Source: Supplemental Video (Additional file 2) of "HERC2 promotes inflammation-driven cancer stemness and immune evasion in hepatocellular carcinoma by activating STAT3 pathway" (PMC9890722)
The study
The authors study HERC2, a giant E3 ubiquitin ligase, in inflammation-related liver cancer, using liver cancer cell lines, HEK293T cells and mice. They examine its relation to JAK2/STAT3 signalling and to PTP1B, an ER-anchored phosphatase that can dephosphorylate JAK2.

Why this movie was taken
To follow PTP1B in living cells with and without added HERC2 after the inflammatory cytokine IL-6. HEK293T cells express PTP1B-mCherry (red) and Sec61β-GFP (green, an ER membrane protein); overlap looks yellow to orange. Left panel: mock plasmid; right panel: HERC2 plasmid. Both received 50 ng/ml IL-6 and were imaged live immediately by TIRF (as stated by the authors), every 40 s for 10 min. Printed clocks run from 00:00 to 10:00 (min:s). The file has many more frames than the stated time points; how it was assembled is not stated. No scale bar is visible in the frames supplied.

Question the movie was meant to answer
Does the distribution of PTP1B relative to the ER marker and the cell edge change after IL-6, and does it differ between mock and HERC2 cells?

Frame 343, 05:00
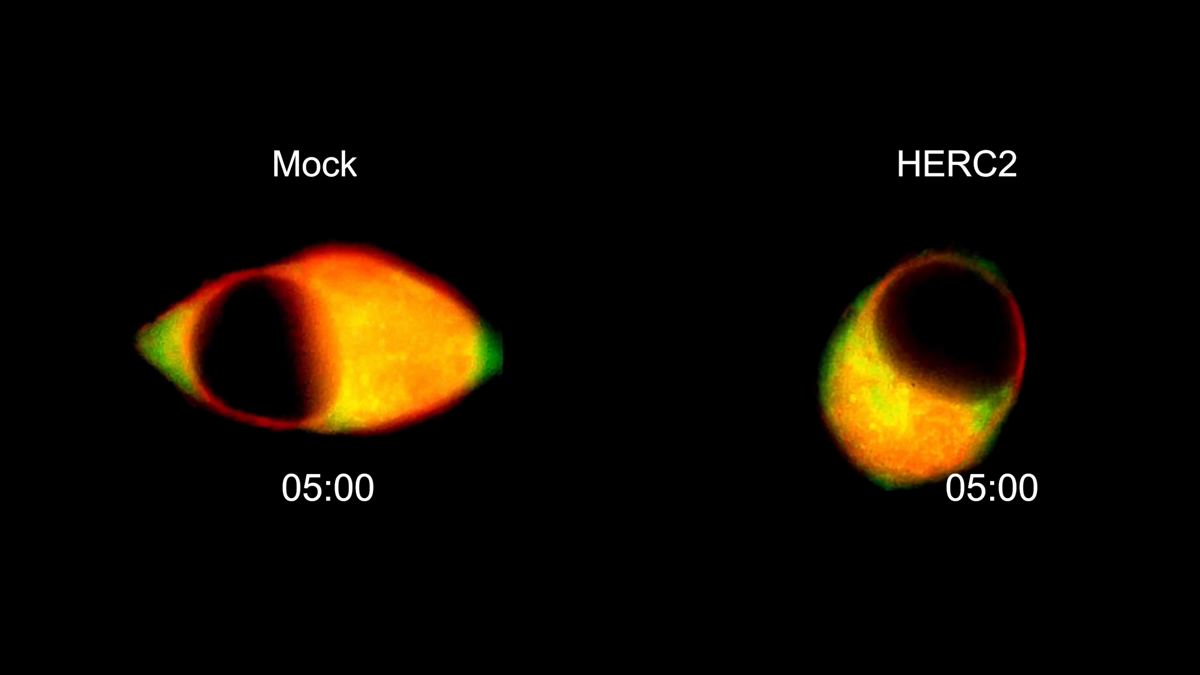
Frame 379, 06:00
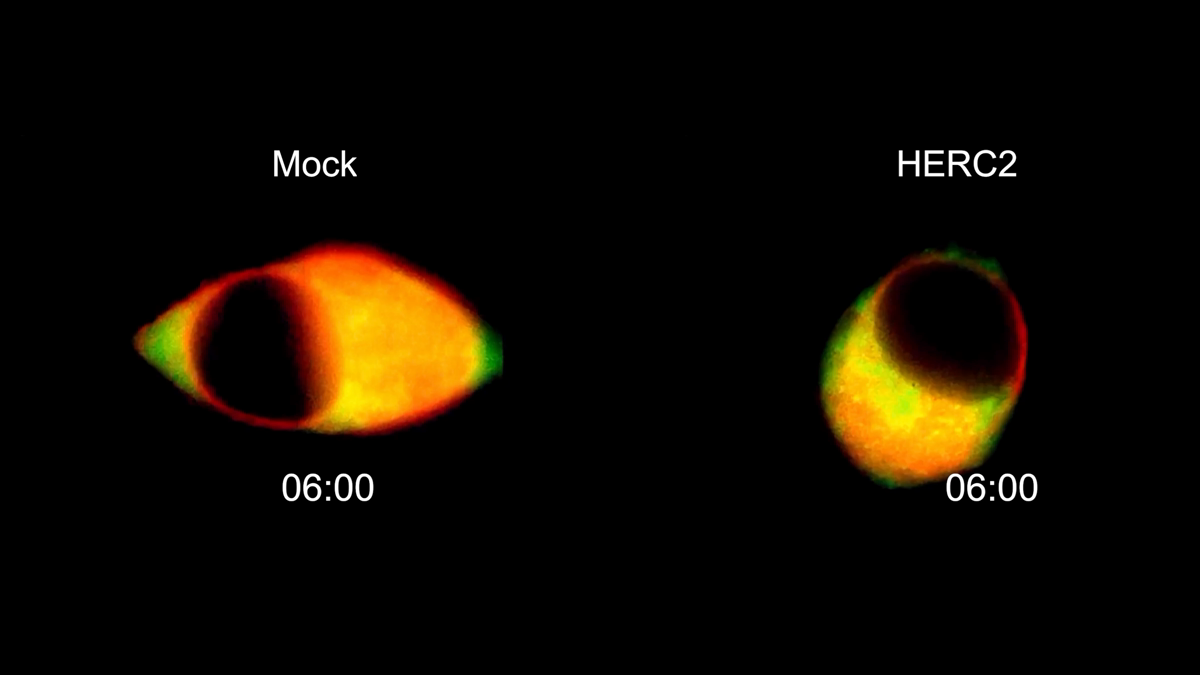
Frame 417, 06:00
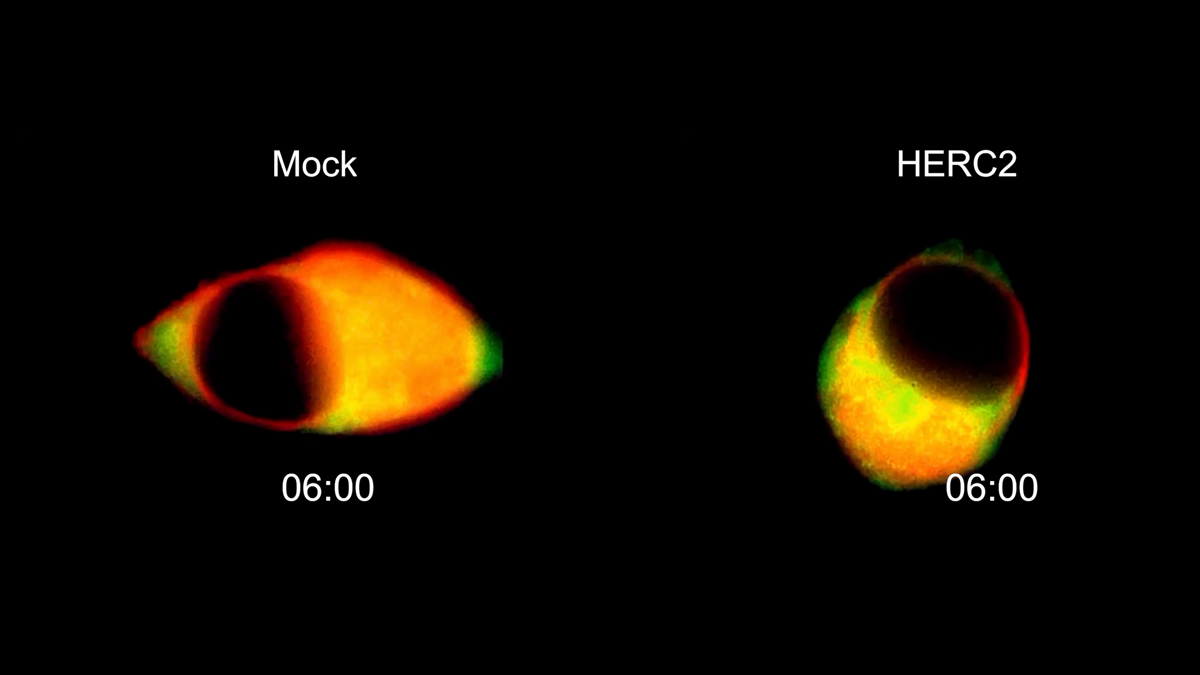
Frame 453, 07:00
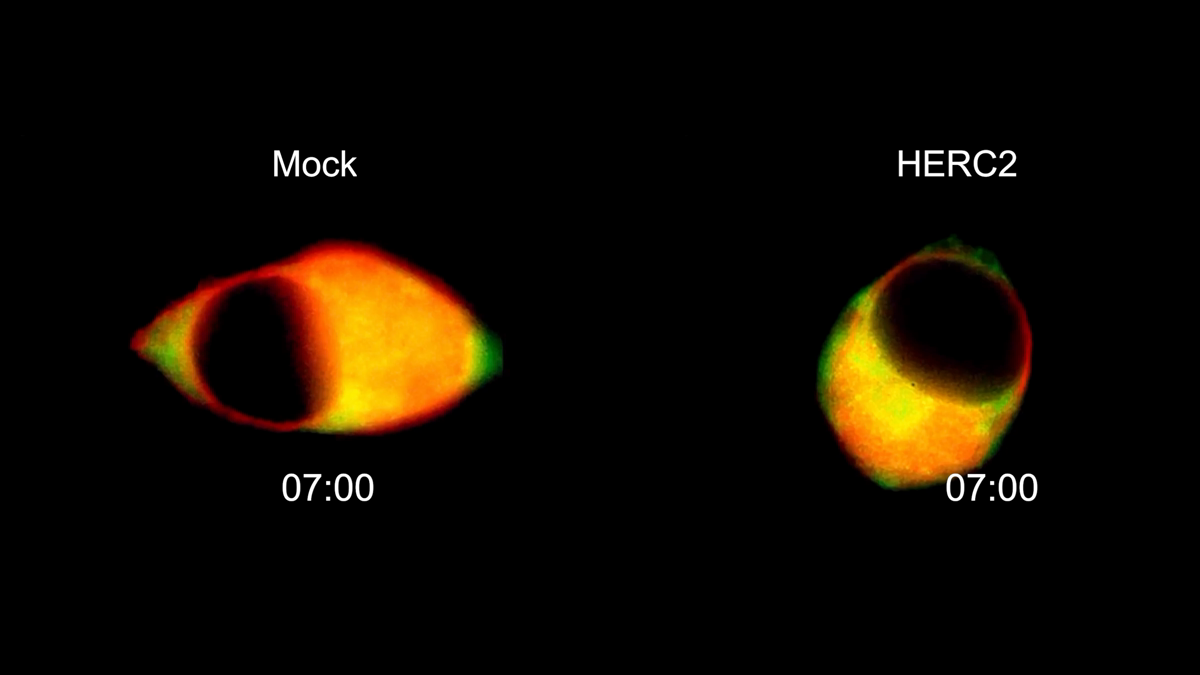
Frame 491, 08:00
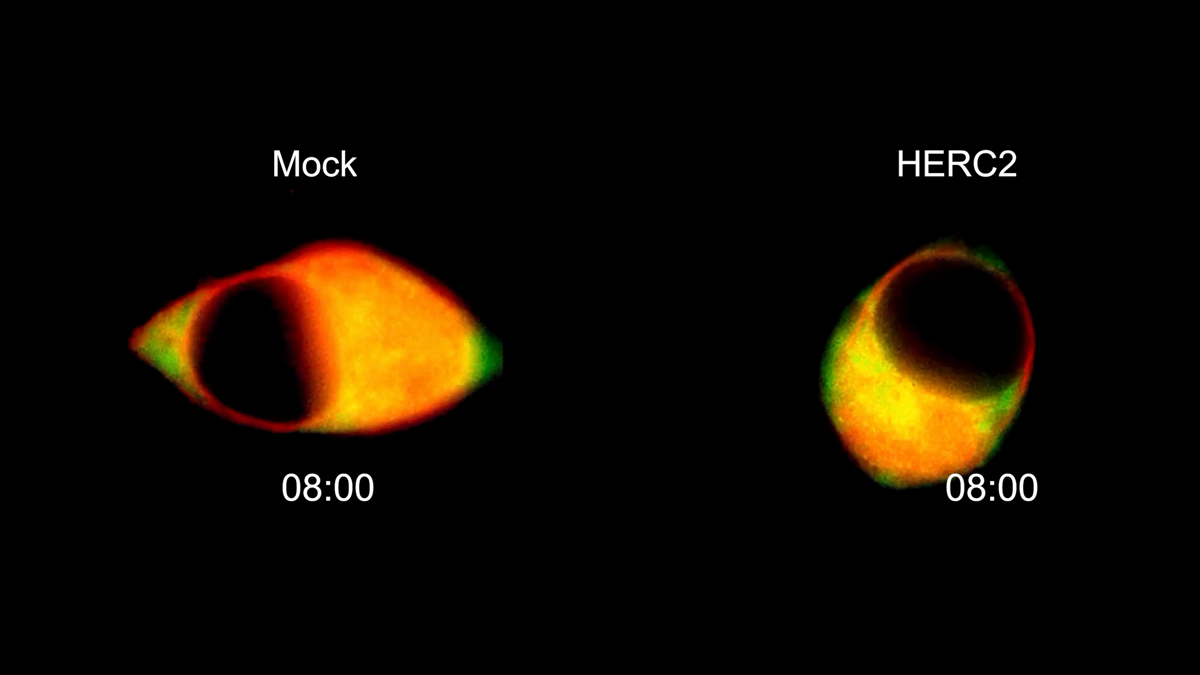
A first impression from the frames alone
A PTP1B-rich, Sec61β-poor cap forms at a slowly extending tip and outlasts mixing in the ER behind it. Seen: at the start Sec61β leads this tip to its end. From about the 6:00 sample PTP1B outweighs it in the outermost sliver, the cap enlarges by about 7:20, and it is still present at 10:00 while the tip lengthens slightly. Around 9:20 Sec61β returns to the tip interior but not to the apex, so the two compartments vary partly independently. Known: PTP1B is tail-anchored in the ER, so PTP1B without a general ER marker is unexpected. Inference: it could be ER held at plasma membrane contacts, a Sec61β-poor tubule entering a protrusion, or PTP1B outside normal ER. It is the only edge change that builds and lasts, but it is one site in one cell.

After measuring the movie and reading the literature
PTP1B passes ER marker at one cell tip
At one of the two pointed ends of a single control cell, the red PTP1B signal creeps outward over ten minutes until it passes the green ER marker, a change the authors appear to show already, with arrows, in Figure 7F, while the opposite end of the same cell does not do it.

First, the limits. No unstimulated cell, second movie, membrane marker or raw channel exists here, so the cause cannot be tested. The event is seen at 1 of 2 tips of 1 mock cell, and the other tip goes against it.

PTP1B is tail-anchored in the ER, so an edge with PTP1B but no ER marker would be notable. At the left mock tip the change is real. The file holds about 16 independent samples. In the outer 8 px, red/green goes from 6/58 to 80/1 at frame 471 and 51/1 at 583. The red edge trails green by 18 px at the start and leads by 7.5 px at the end, though the late cap is dim: at a high threshold the lead is lost in the last two samples. Whole-cell shifts are half a pixel or less.

The opposite tip, which I first wrongly called untestable, stays green-led in 16 of 16 samples, and its red lags further, from -10 to -18 px. It is partly cut by the panel edge. Around the rim, 1 of 24 mock sectors converts clearly from green-led to red-led; another drifts towards green. In the HERC2 cell 0 of 24 convert, and its left rim becomes greener, which fits the authors' contrast.

Red-led margins are ordinary in this mock cell: 18 of 24 sectors are red-led at both start and end, as are 5 of 24 in the HERC2 cell. The tip therefore comes to resemble its flanks. Background is clipped to zero and red is saturated, so faint Sec61β may be hidden. Clipping alone cannot explain a change at one tip only.

I favour a local ER or shape change that lets PTP1B fill this tip while Sec61β dips and later recovers (about 50%, inferred). Movement to ER-plasma membrane contacts is possible (about 20%), but one tip out of two is weak support. A Sec61β-poor ER domain (15%), tilt or focus (10%) and PTP1B outside the ER (5%) remain.

The finding is already in the source paper. Fig. 7F shows channel panels at 0, 5 and 10 min with arrows on the mock red apex; my rotated crop matches by eye, and the text calls it translocation to ER-PM junctions. Figs 6 and 9 and the supplement legends add no further data on it. Related work places ER-bound PTP1B at cell contacts and at tips of ER tubules, and supplies a contact-ratio assay.

What is left is a caution: Fig. 7F's mock panels appear to show the one tip that changed, while the opposite tip of the same cell did not.

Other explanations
1. IL-6-driven PTP1B movement to ER-plasma membrane contacts (authors' reading), about 20%. For: outward advance after IL-6; HERC2 left rim moves the other way; membrane-fraction blots in Fig. 7G-H. Against: only 1 of 2 mock tips; the other becomes more green-led; most mock margins are red-led from the start; no contact or membrane marker and no unstimulated cell.
2. A PTP1B-richer, Sec61β-poorer ER domain entering the protrusion, about 15%. For: the two channels change partly independently, and it can be local. Against: no tubules resolved; published PTP1B and Sec61 both reach cell contacts.
3. PTP1B outside normal ER, such as mitochondria, about 5%. For: tail-anchored PTP1B reaches mitochondria, and Sec61 may not track all ER membrane. Against: diffuse rim without mitochondrial shape.
4. Focus or optical-section change, tilt or channel offset, about 10%. For: an opposite drift at the two tips could come from tilt; the sharp nuclear hole makes a pure TIRF plane doubtful (inference). Against: sub-pixel whole-cell shift and steady totals; tilt was not tested directly.

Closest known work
Nearest: PMC9890722 (source; passages and Figs 6, 7, 9 opened): same system and very probably the same tip, read as movement to ER-PM junctions. Left as new: the opposite tip does not do it, red-led margins exist from time zero, and Sec61β dips then recovers.
PMC3360045 (passages opened): ER-bound PTP1B reaches the plasma membrane at cell-cell contacts, with SREP or Sec61 reaching there too. Differs: no IL-6, substrate-trapping mutant in the co-marker images, no marker-poor edge described in the passages read.
PMC3372476 (passages opened): PTP1B-Src puncta at tips of dynamic ER tubules at the ventral membrane, by TIRF. Differs: puncta, not a cap.
PMC11236710 (passages opened): ER-PM contacts polarised to the back of migrating cells, with PTP1B access; MAPPER/SEC61β ratio. Differs: no IL-6; gives the right assay.
PMC4592070 (passages opened): PTP1B also on mitochondria; Sec61 not guaranteed to track all ER membrane. Differs: no moving edge.
PMC6019657 (abstract only, a check, not opened): Sec61β binds microtubules.

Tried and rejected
Drift or changing registration as sole cause: rejected. Fixed display cut-off as sole cause: rejected, because the opposite tip under the same settings stays green-led. Bleaching: total green falls about 6%, too little for apex green from 58 to 1. Threshold choice: trend holds at 10-80 but reverses late at 100. Opposite tip saturated: my own error, withdrawn. HERC2 as control: 0 of 24 sectors convert and its left rim turns greener; clock text covers part of its lower right, so sectors near 285-345 degrees are unreliable. Tip mosaic in a check was mis-cropped and replaced by a check. One search for IL-6-driven PTP1B translocation found no closer case.

